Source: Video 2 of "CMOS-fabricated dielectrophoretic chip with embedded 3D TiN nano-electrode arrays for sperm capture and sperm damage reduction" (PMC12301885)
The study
The authors put diluted boar or bovine semen on a chip carrying an array of tiny titanium nitride electrodes recessed in an insulating layer. They switch on an alternating electric field, which exerts a dielectrophoretic (DEP) force, and test how waveform and electrode spacing affect the sperm.

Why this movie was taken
It is the bovine example. Thawed, unsexed Holstein sperm, about 70 µm long, are in low-conductivity DEP buffer under a coverslip, seen through a metallurgical microscope. No stain or fluorescent marker is described for the filming; the green-brown grid is the chip surface. A title card gives electrodes W7+C1 (nominal capture space 70 µm), square wave, 3 MHz, 20 Vpp, playback 2X. One view follows; a corner label gives the field state ("Off" in the last frame). Red dashed lines probably outline control units (7 × 7 basic units of 10 µm, so about 70 µm wide), but this is not stated. The protocol was 30 s off, 30 s on, 1 min off; whether the clip shows all of it is unsure. No clock or scale bar is seen in the frames supplied.

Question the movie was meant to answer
Does the position or movement of bovine sperm differ between field off and field on, and if so, how and where?

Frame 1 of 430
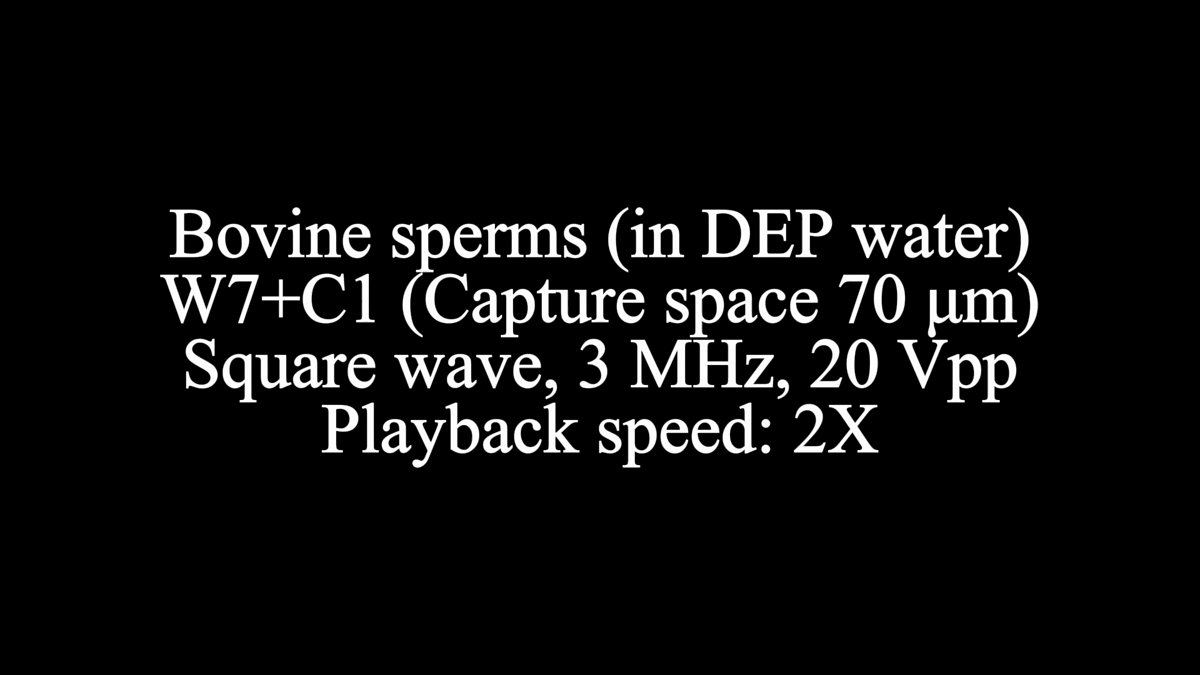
The system is thawed bull sperm in a low-conductivity buffer, in a thin layer of fluid over a microelectrode array. Each cell has a flat head packed with condensed DNA, a midpiece whose mitochondria supply ATP, and a long tail. In motile mammalian sperm, dynein motors slide the axoneme's microtubules to bend the tail and push the cell forward. Freezing and thawing usually leave a mixture of motile, weak and dead cells, and a buffer poor in ions may dampen beating further.

The experiment sets an external force against that self-propulsion. A non-uniform alternating field polarizes the cell and can pull, repel or turn it. At 3 MHz the field should partly bypass the insulating plasma membrane and reach the ion-rich cytoplasm, so intact sperm would probably be drawn toward strong-field electrode edges. Dead cells with leaky membranes may respond differently. The 70 µm capture space named on the card roughly matches one sperm length, so head and tail could feel different field strengths.

This opening card gives only the conditions (square wave, 3 MHz, 20 Vpp, 2X playback). No sperm are visible yet, so their motility, position and orientation before the field remain unknown, and the field-off view must supply that baseline.

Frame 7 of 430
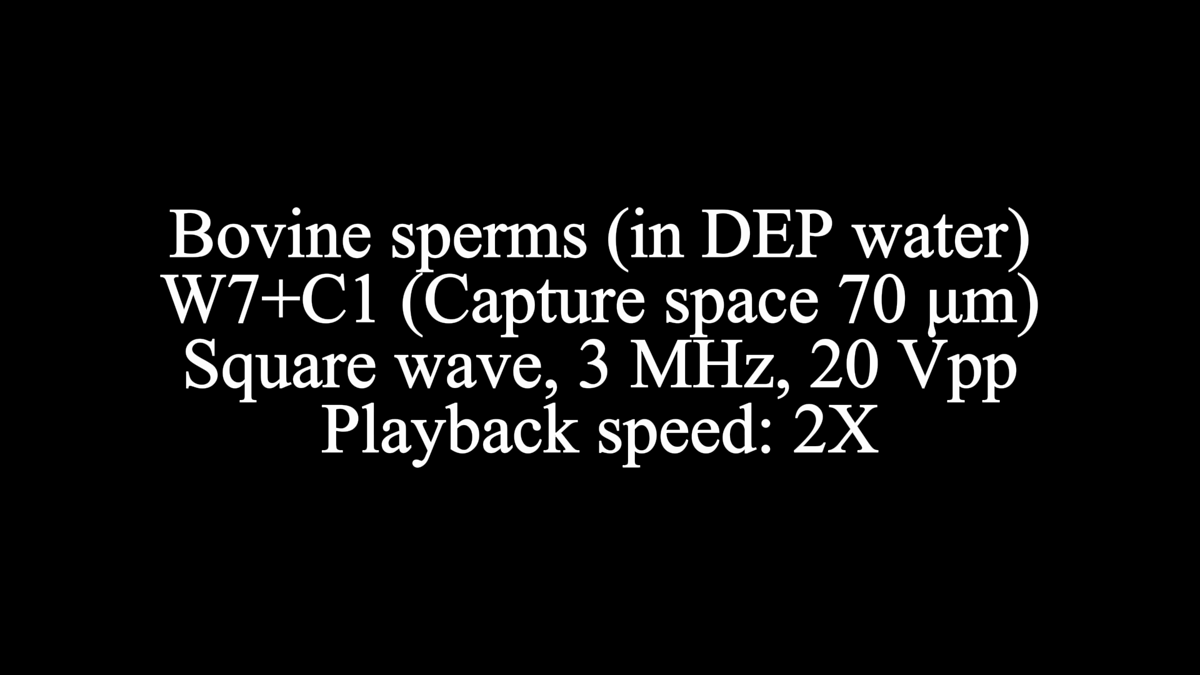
The sperm are still out of view: the title card continues unchanged, so this interval says nothing about their motility, their viability after thawing or their response to the field. The field-off baseline has yet to be seen.

One point is worth settling before the cells appear. Playback is at 2X, so any swimming, drifting or tail beating will look twice as fast as it really was, and apparent vigour should be discounted accordingly. A beating tail will be the better sign of a live, ATP-supplied cell, because a dead sperm can also move if the fluid carries it or, once the field is on, if dielectrophoresis pulls it.

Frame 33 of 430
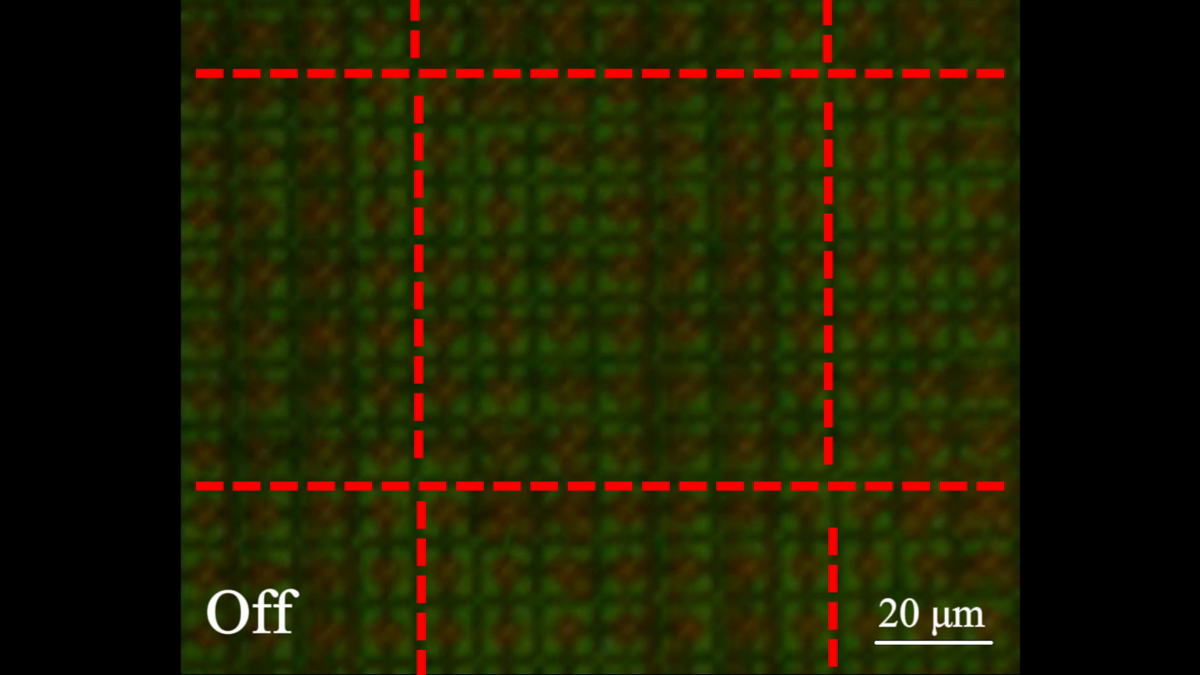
The sperm should now be in their field-off state, where no dielectrophoretic force acts and only tail beating, fluid drift, settling or sticking to the chip can decide where a cell lies. This first view of the array, labelled Off, shows the repeating electrode pattern, but I cannot pick out a head or tail with confidence. That does not show that the cells are absent: unstained sperm are thin and nearly transparent, and their faint contrast could be lost against the chip pattern or lie out of focus. Motion between frames will probably reveal them better than a still.

The scale bar makes each dashed square about 70 µm wide, which supports reading it as one control unit. A bull sperm stretched out would span nearly the whole square, while its head, typically 8–10 µm long, would cover about one basic unit. Baseline position and motility remain unestablished.

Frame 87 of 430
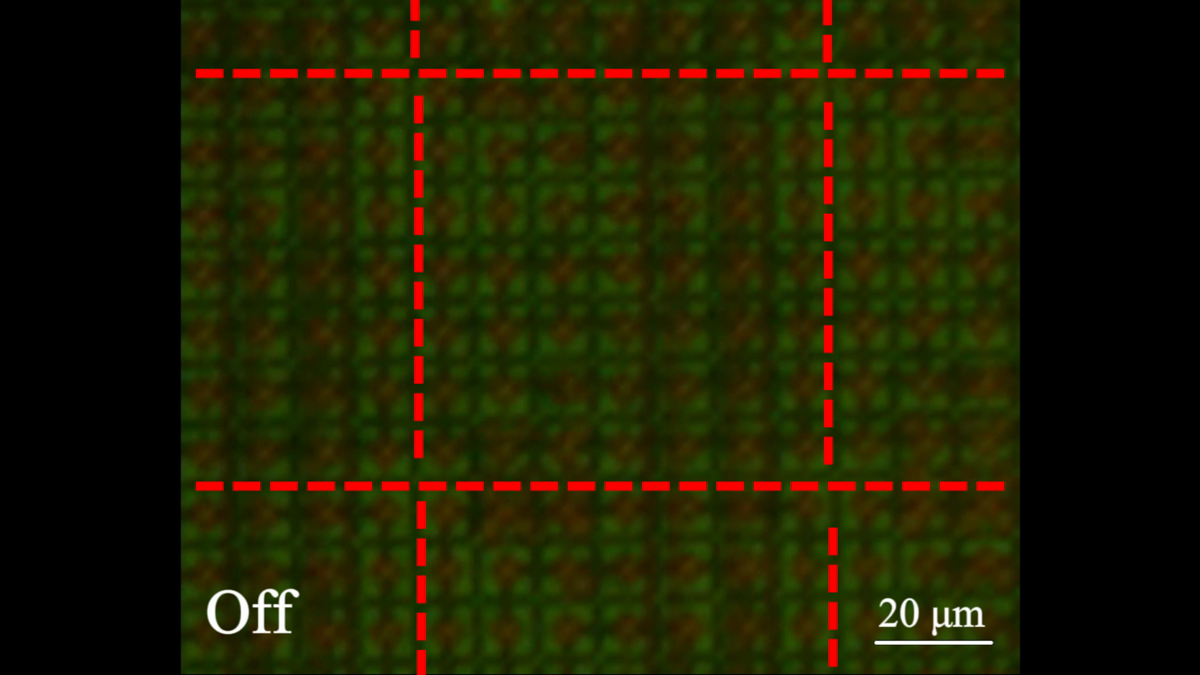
At least one sperm is probably already swimming with the field off. In the unit diagonally beyond the central unit's lower corner, a small spot about 4 µm across, close to the width of a bull sperm head, flashes near frames 44–50 and again near 60–70, about 14 µm closer to the central unit, then turns dark. A flat head rolling as the tail beats would probably switch like this. In other work about two thirds of free-swimming, sex-sorted bull sperm spun their heads (PMC6199306). No tail is resolved, so the repeated, displaced flashes are the evidence for a moving cell.

A second spot flashes beyond the central unit's upper border, first near frame 54, then about 9 µm farther along that border from frame 75 on, the opposite way. Two cells heading in opposite directions speak against one shared fluid drift.

A third, head-sized dark patch slowly deepens in the lower half of the central unit and does not travel. It may be an immotile or adhering sperm, or a particle.

The baseline thus holds two probable slow swimmers and one stationary object, with no gathering at unit borders.

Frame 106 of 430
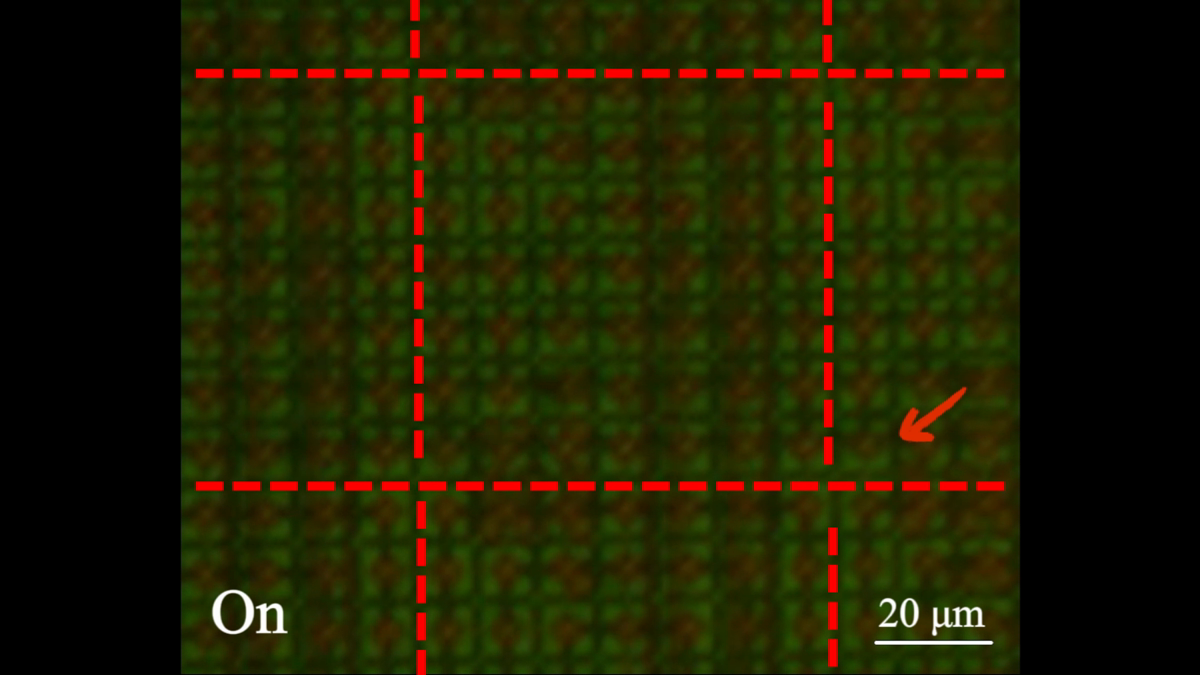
The sperm now come under the alternating field: the label changes to On in the last frame of this interval. At 3 MHz, charges in the cell and buffer should redistribute within microseconds, but the cell must then be dragged through viscous fluid, so turning or travelling would probably take from a fraction of a second to several seconds. No response at this first sampled moment is therefore uninformative.

The baseline swimmer is now better established. It flashes near frame 92, having crossed into the unit beside the central one, about 14 µm from its previous site. A faint dark trace near frame 103 lies a further 10 µm or so toward the central unit. The authors' arrow appears here with the field, close to the corner where four units meet, so it probably marks this sperm. Its approach to the central unit therefore began without dielectrophoresis.

The other swimmer, beyond the upper border, flashes on until about frame 98 and again at the end, some 8 µm away. The dark patch in the central unit has stayed in place, so it was there before the field could have carried it.

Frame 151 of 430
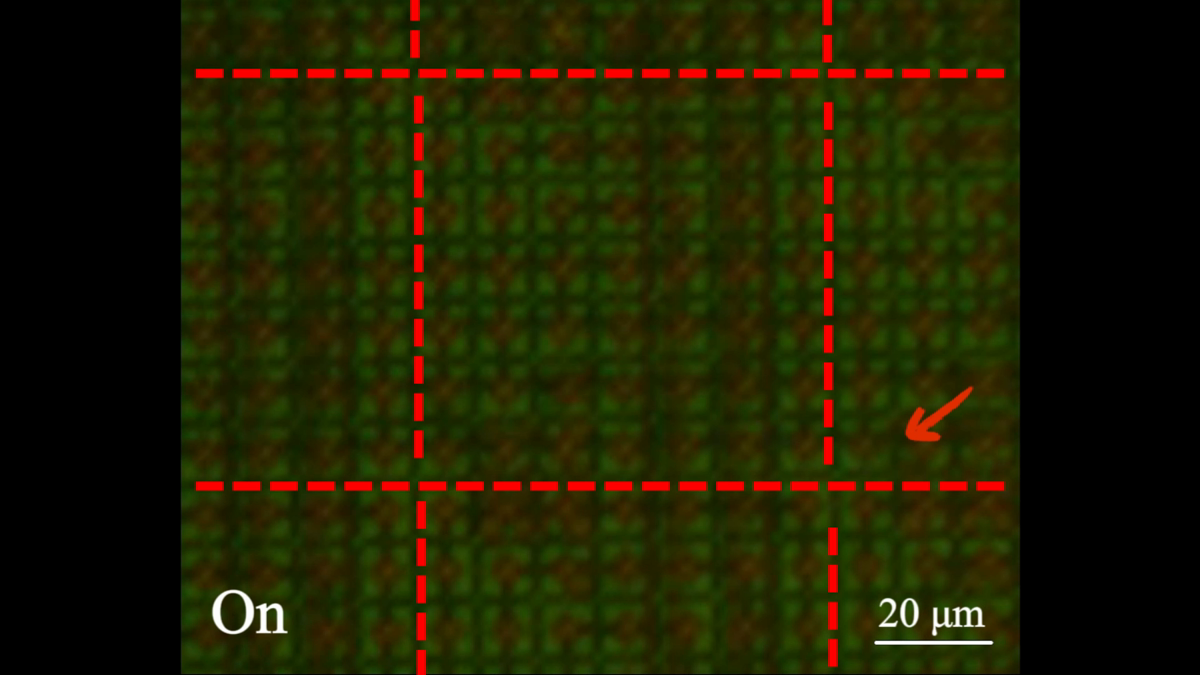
The marked sperm keeps moving with the field on and is not caught at the unit corner. Its head flashes near the arrow around frames 107–115, dims to a dark spot at the same place until about 128, then darkens and flashes again near 134–143 about 14 µm away, just outside the central unit's side border. Both flashes are head-sized, and the bright–dark switching suits a flat head rolling or tilting. A faint dark streak trails some 20 µm from the first site around 122–130; it could be the midpiece and tail, though the arrow partly hides it.

The pause of about 20 frames after switch-on could be brief dielectrophoretic holding, but the swimmer beyond the upper border lingered as long at one site before the field came on. That second cell has now advanced about 10 µm along the border and flashes more strongly, near 125–152. Both cells keep the opposite headings they had before switch-on. No alignment with the control units or gathering at electrode edges is visible.

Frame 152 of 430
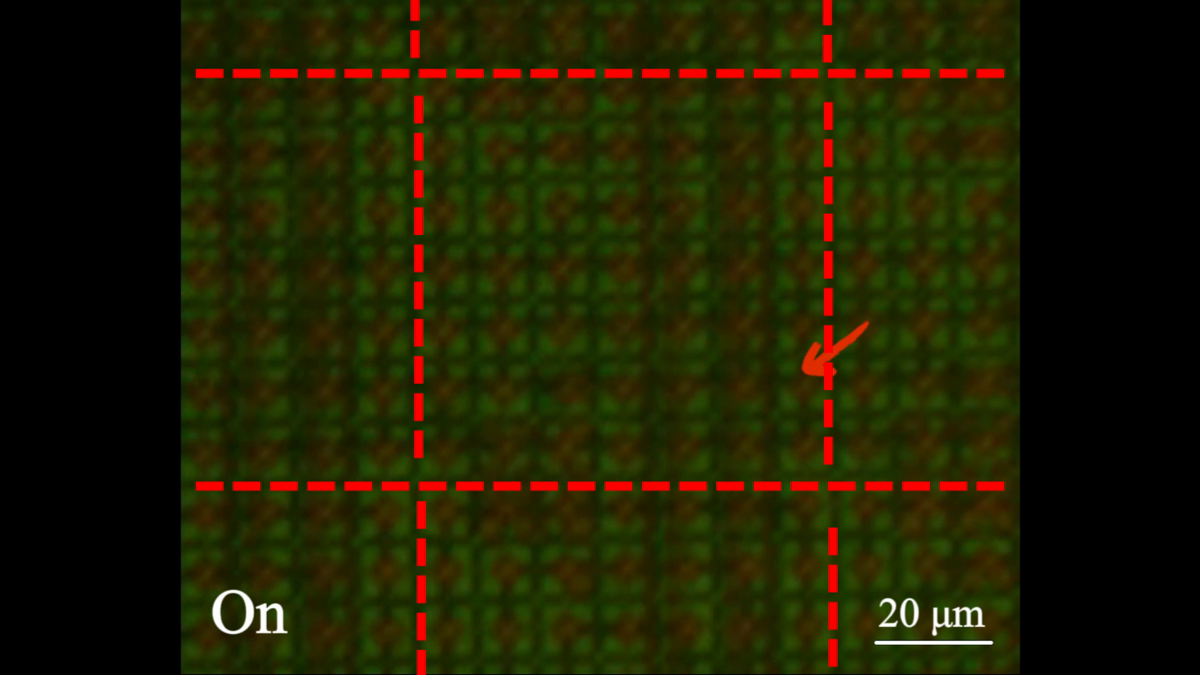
The marked sperm shows nothing new in this single-frame step: its last flash, some ten frames earlier, has faded, and no head or tail stands out at either arrow site. What changes is the authors' arrow, which jumps about 20 µm to just inside the central unit's side border. That is only about 8 µm from where the head last flashed, and farther along its way into the unit, so the arrow probably follows the cell in occasional steps. The jump's size and timing are the annotator's and give no speed.

A shift toward the border between units would fit attraction to a steeper field there, if that is where the electrodes' voltages differ. The cell was already heading this way before switch-on, however, so swimming explains it without the field. A cell that stayed at this border while the field is on would favour trapping over passing through.

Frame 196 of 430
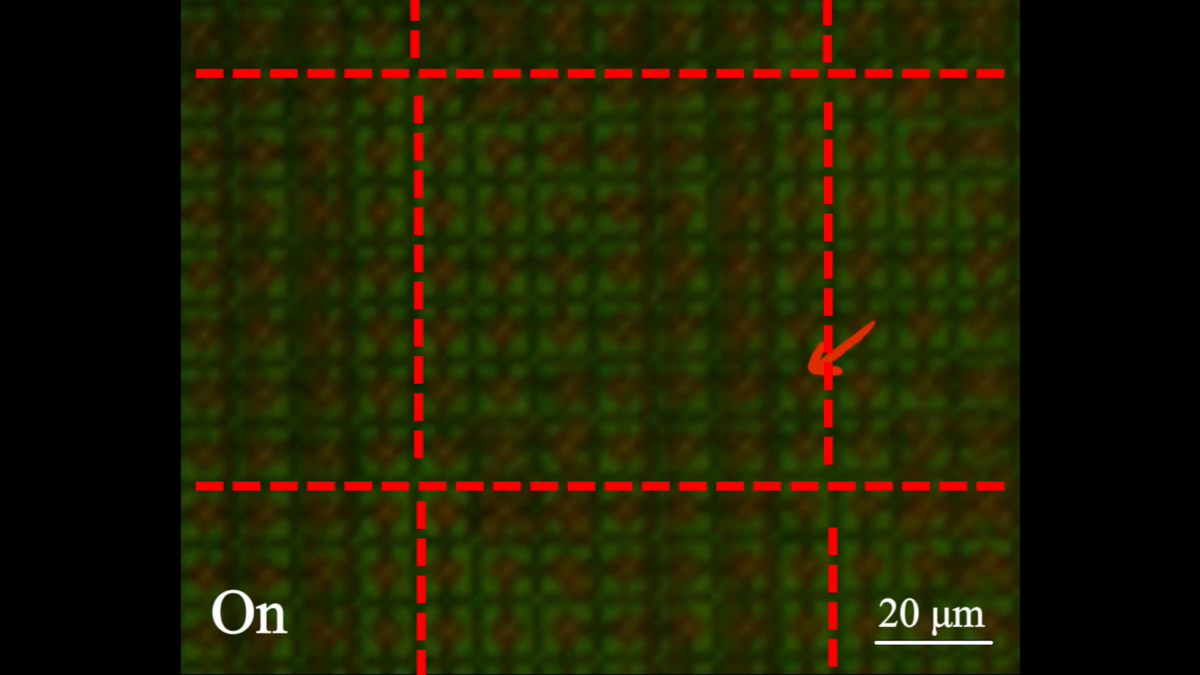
The marked sperm crosses the side border into the central unit and continues past the arrow. Its head flashes a few microns from the arrow tip near frame 157, then turns into a dark, elongated spot about 8 × 4 µm at the same place until about 180, close to the size of a bull sperm head. From about 186 a smaller dark spot lies some 13–18 µm farther along, just inside the border. The reversal from bright to dark fits a head rolling to show another face.

The head lingers at one site for about 20 frames and then reappears elsewhere, while the arrow does not move. Dielectrophoretic holding that slips is possible, but similar pauses occurred with the field off, and a head visible only at certain tilts would also seem to hop. An adhering cell would not have moved on. The dark patch in the lower half of the unit is unchanged, so field-on conditions have neither freed it nor drawn it to an electrode edge.

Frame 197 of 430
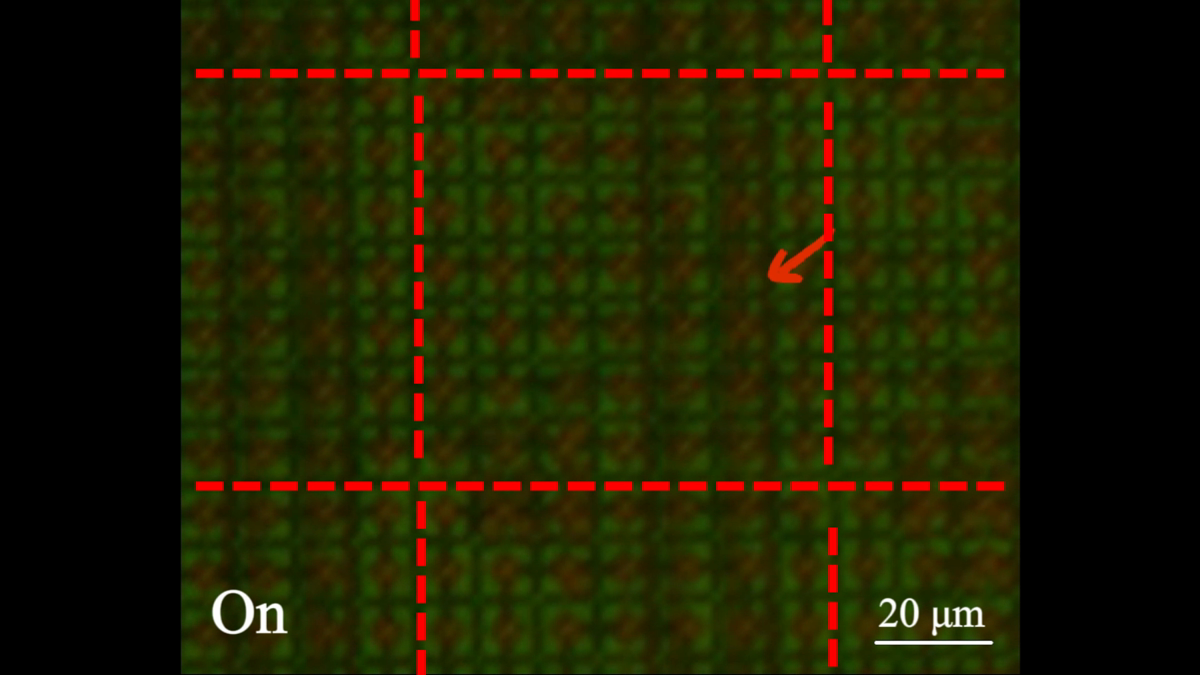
The marked sperm does not visibly move in this single-frame step; its small dark spot, just inside the side border, is still where it was. The authors' arrow jumps about 17 µm and now points roughly 10 µm inside that border, about 7 µm from the spot. The arrow is catching up with a cell that had already left its previous site, so the jump is an annotation and not a leap by the sperm.

The cell was therefore not lastingly held at the border. It may be swimming slowly or being drawn on toward another strong-field site. With a length of about 70 µm it lies across several basic units, so its head could shift while its tail feels a different field. Its continued progress along the pre-field route favours self-propulsion, without excluding dielectrophoresis.

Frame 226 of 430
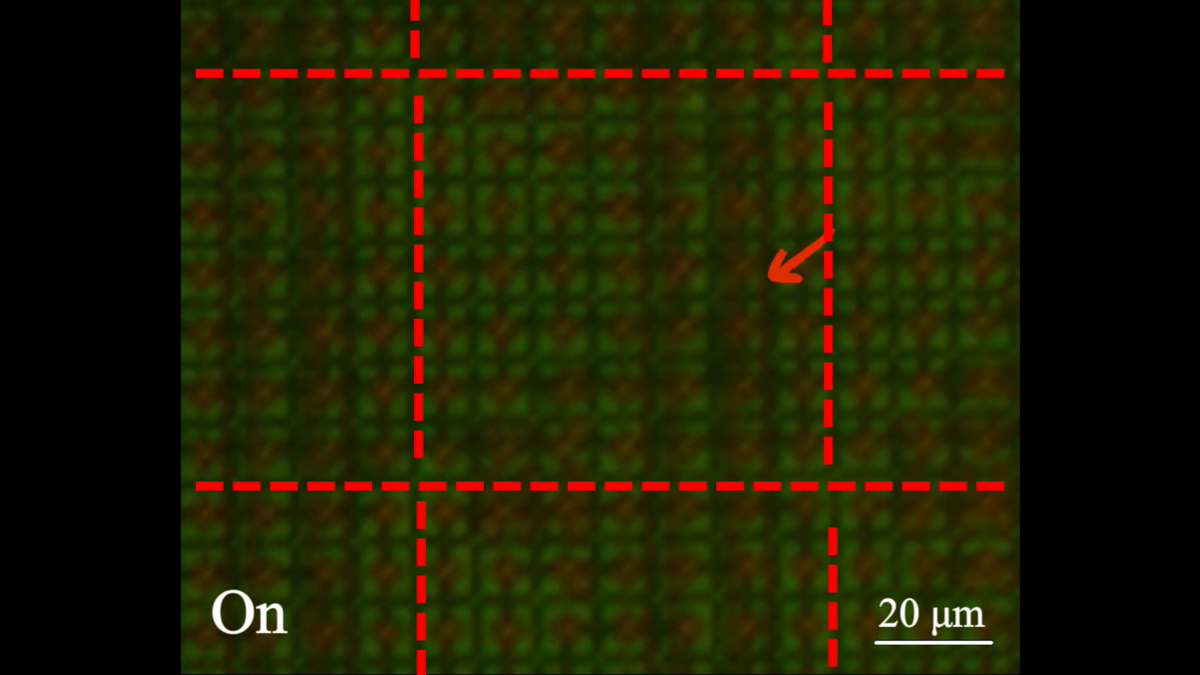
The marked sperm moves farther into the central unit with the field on. After a stretch in which it cannot be made out, an elongated dark spot about 9 × 3 µm appears near frame 214, roughly 20 µm from its previous site, and persists to the end of the interval. Its size suits a bull sperm head seen edge-on or in profile. It now lies nearer the lower border than the arrow tip does, so the cell weaves from side to side as it advances.

Such weaving is expected of a sperm whose tail beats in three dimensions and turns its head, although low sampling and intermittent visibility could exaggerate it. The arrow holds its site meanwhile, so its pause should not be read as the cell's. Beyond the upper border, the second swimmer shows as a dark spot near 210 and flashes just inside the border at the end, still travelling the opposite way. No cells gather at electrode edges or unit borders.

